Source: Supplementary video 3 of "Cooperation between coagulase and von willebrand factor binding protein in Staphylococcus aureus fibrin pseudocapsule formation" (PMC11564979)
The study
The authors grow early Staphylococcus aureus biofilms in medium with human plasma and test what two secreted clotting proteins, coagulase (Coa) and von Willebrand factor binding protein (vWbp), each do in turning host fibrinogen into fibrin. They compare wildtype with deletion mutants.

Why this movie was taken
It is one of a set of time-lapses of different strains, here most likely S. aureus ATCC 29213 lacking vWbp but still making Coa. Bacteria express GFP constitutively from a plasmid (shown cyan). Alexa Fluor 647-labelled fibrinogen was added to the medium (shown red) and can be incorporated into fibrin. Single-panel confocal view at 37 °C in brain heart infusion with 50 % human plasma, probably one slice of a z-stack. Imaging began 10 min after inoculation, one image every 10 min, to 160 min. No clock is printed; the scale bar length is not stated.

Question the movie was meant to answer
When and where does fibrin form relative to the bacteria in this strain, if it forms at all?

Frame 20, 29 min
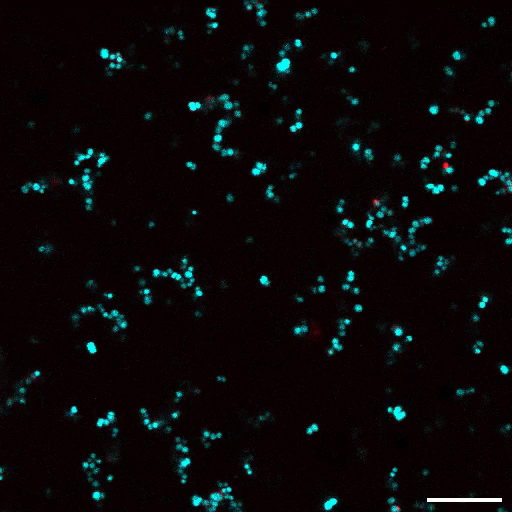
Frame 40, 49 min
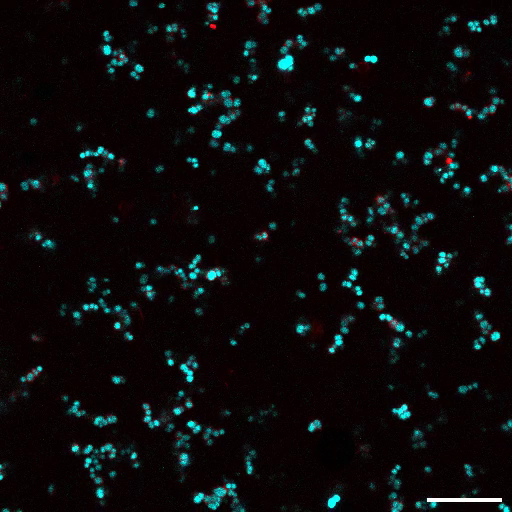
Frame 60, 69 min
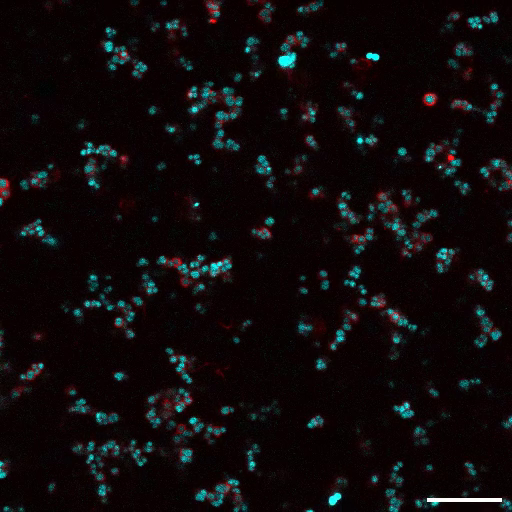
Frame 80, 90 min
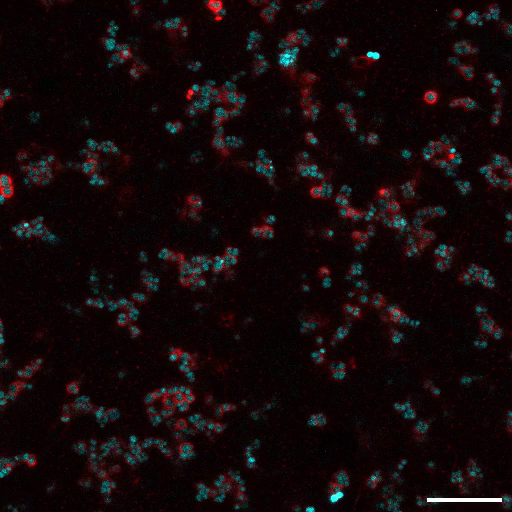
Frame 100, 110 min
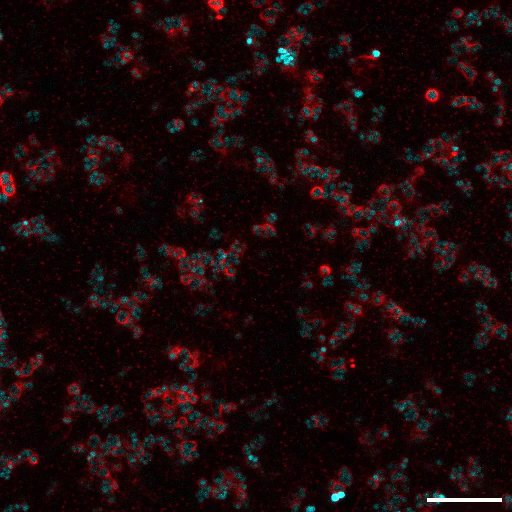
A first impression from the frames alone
A growing GFP-bright clump stays largely uncoated while touching a heavily coated column. Seen: the top clump is a very bright blob from 22 to 87 min, then resolves into a cluster of many small cocci by 100-117 min, consistent with division although a focus change at 90 min contributes. It still has no clear rims of its own while the fibrinogen-rich column just below becomes bright and compartmented. A second small bright packet nearby also stays bare to the end. Inference: proximity to clotting is not enough to coat a cell, and bareness does not simply mean dormancy. These lineages may lack surface receptors for fibrinogen or Coa, or have low coa expression, giving a coat-negative subpopulation.

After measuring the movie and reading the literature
Bright clump gets a partial late fibrin edge
A very bright clump of staphylococci beside a clot-coated column looks bare at first but has fibrin along two of eight sectors of its edge by 160 min, and nothing in the movie shows that it is a dividing lineage unable to be coated.

Two tests the claim needs could not be run: counting divisions, because the clump is clipped until 80 min, and looking above and below the slice. A third, whether bright cells here are barer than their dim neighbours, was run and came out against it.

The clump is real. It is absent in the first image and present at 20 min, so it settled into view. The field matches the vWbp-mutant row of Fig. 2a, and the movie holds 16 true images.

Growth is not established. The 'many small cocci' appear in one step at 90 min, when the clump loses saturation and a separate packet dims to under a third and then recovers; I infer a change of plane. Resolvable spots then stay at 6 to 10, but field counts also level off, so division is neither shown nor excluded. The clump dims at least 2.9-fold, which would fit slow division, against 5.9-fold for the field.

Bareness holds only in part. By 160 min, 2 of 8 sectors of the clump's edge reach 151, above the field's 90th percentile of 93; the rest are 35 to 83. Whether that fibrin belongs to the clump or to the adjoining column and fibres is untested. The two bright cores are the least red of 9 spots (40 and 41), but only 3 of 7 dim spots are strongly red, and all three lie at the edge. Position explains this as well as brightness. One of those three was already beside fibrin while bright. The small packet is bare throughout.

Bright cells as a class do not support a coat-negative type in this movie: they were less red than dim neighbours in 1 of 8, 1 of 8 and 4 of 14 cases. In wildtype the trend is weakly the other way, 15 of 24, 27 of 43 and 18 of 33. Some measurements favour unusual bareness: only 5 % of 131 crowded dim cells are as bare as the cores, and rims survive video compression, so their absence on the left side is not a codec effect.

The source paper already reports bright cells without pseudocapsules and takes them to be non-dividing, and describes groups sharing one outer coat. Subpopulation expression of coa is known from reporters (PMC6960292). What remains is the history of one clump, most simply a packed group with late, partial edge fibrin. The proposed lineage is unsupported.

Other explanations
(1) The paper's rule, bright cells are non-dividing and bare, about 0.25. For: the 2 cores are the least red of 9 spots; the packet keeps its GFP and stays bare. Against: in this movie bright cells were less red than dim neighbours within 3 um in only 1 of 8 (frame 104, top 2 %), 1 of 8 (frame 124) and 4 of 14 (frame 150); the difference runs the other way, p 0.02, 0.08, 0.14. A bright pair at x 378, y 48 is at red percentile 93. (2) Coat outside this slice, or chance, about 0.1: 18 % of 405 dim cells 2.4-7 um from a top-decile coated cell are equally bare at 160 min; needs the z-stack, which cannot be seen. (3) A dividing lineage lacking Coa or fibrinogen receptors, about 0.03: no reporter, no proven division, late edge fibrin. Locally secreted Coa also diffuses, by the paper's account. (4) Codec hiding a rim, about 0.02: rims survived 8 of 8 trials; interior red remains unreliable.

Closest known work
PMC11564979 (source, passages and all figures opened): same phenomenon, GFP-bright bare cells beside coated ones, and groups in shared capsules; quantified for wildtype only. Left as new: only the history of one clump in one slice. PMC6960292 (passages opened): coa reporter active in a subpopulation during biofilm growth; bears on unequal Coa, but no fibrin coat in the passages read. PMC3257306 (passages opened): Coa-dependent pseudocapsule around whole microcolonies, at 16 h in collagen gel. PMC10311078 (passages opened): Coa at cell surfaces; nothing on bare cells in the passages read.

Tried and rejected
My first reading, that within the clump bright members are bare and dim members coated: narrowed after fine detection gave only 3 of 7 dim spots strongly red, all at the edge, and the neighbour-paired test ran the other way in this movie. Fixed and relative areas and spot counts as proof of growth (undecided). GFP against ring red across the field (rho 0.18-0.25, slightly positive). Codec erasure of rims. Lateral drift at 90 min (under 0.5 px). Tests not possible here: z-stack, lineage tracking under clipping, coa or ClfA reporters.

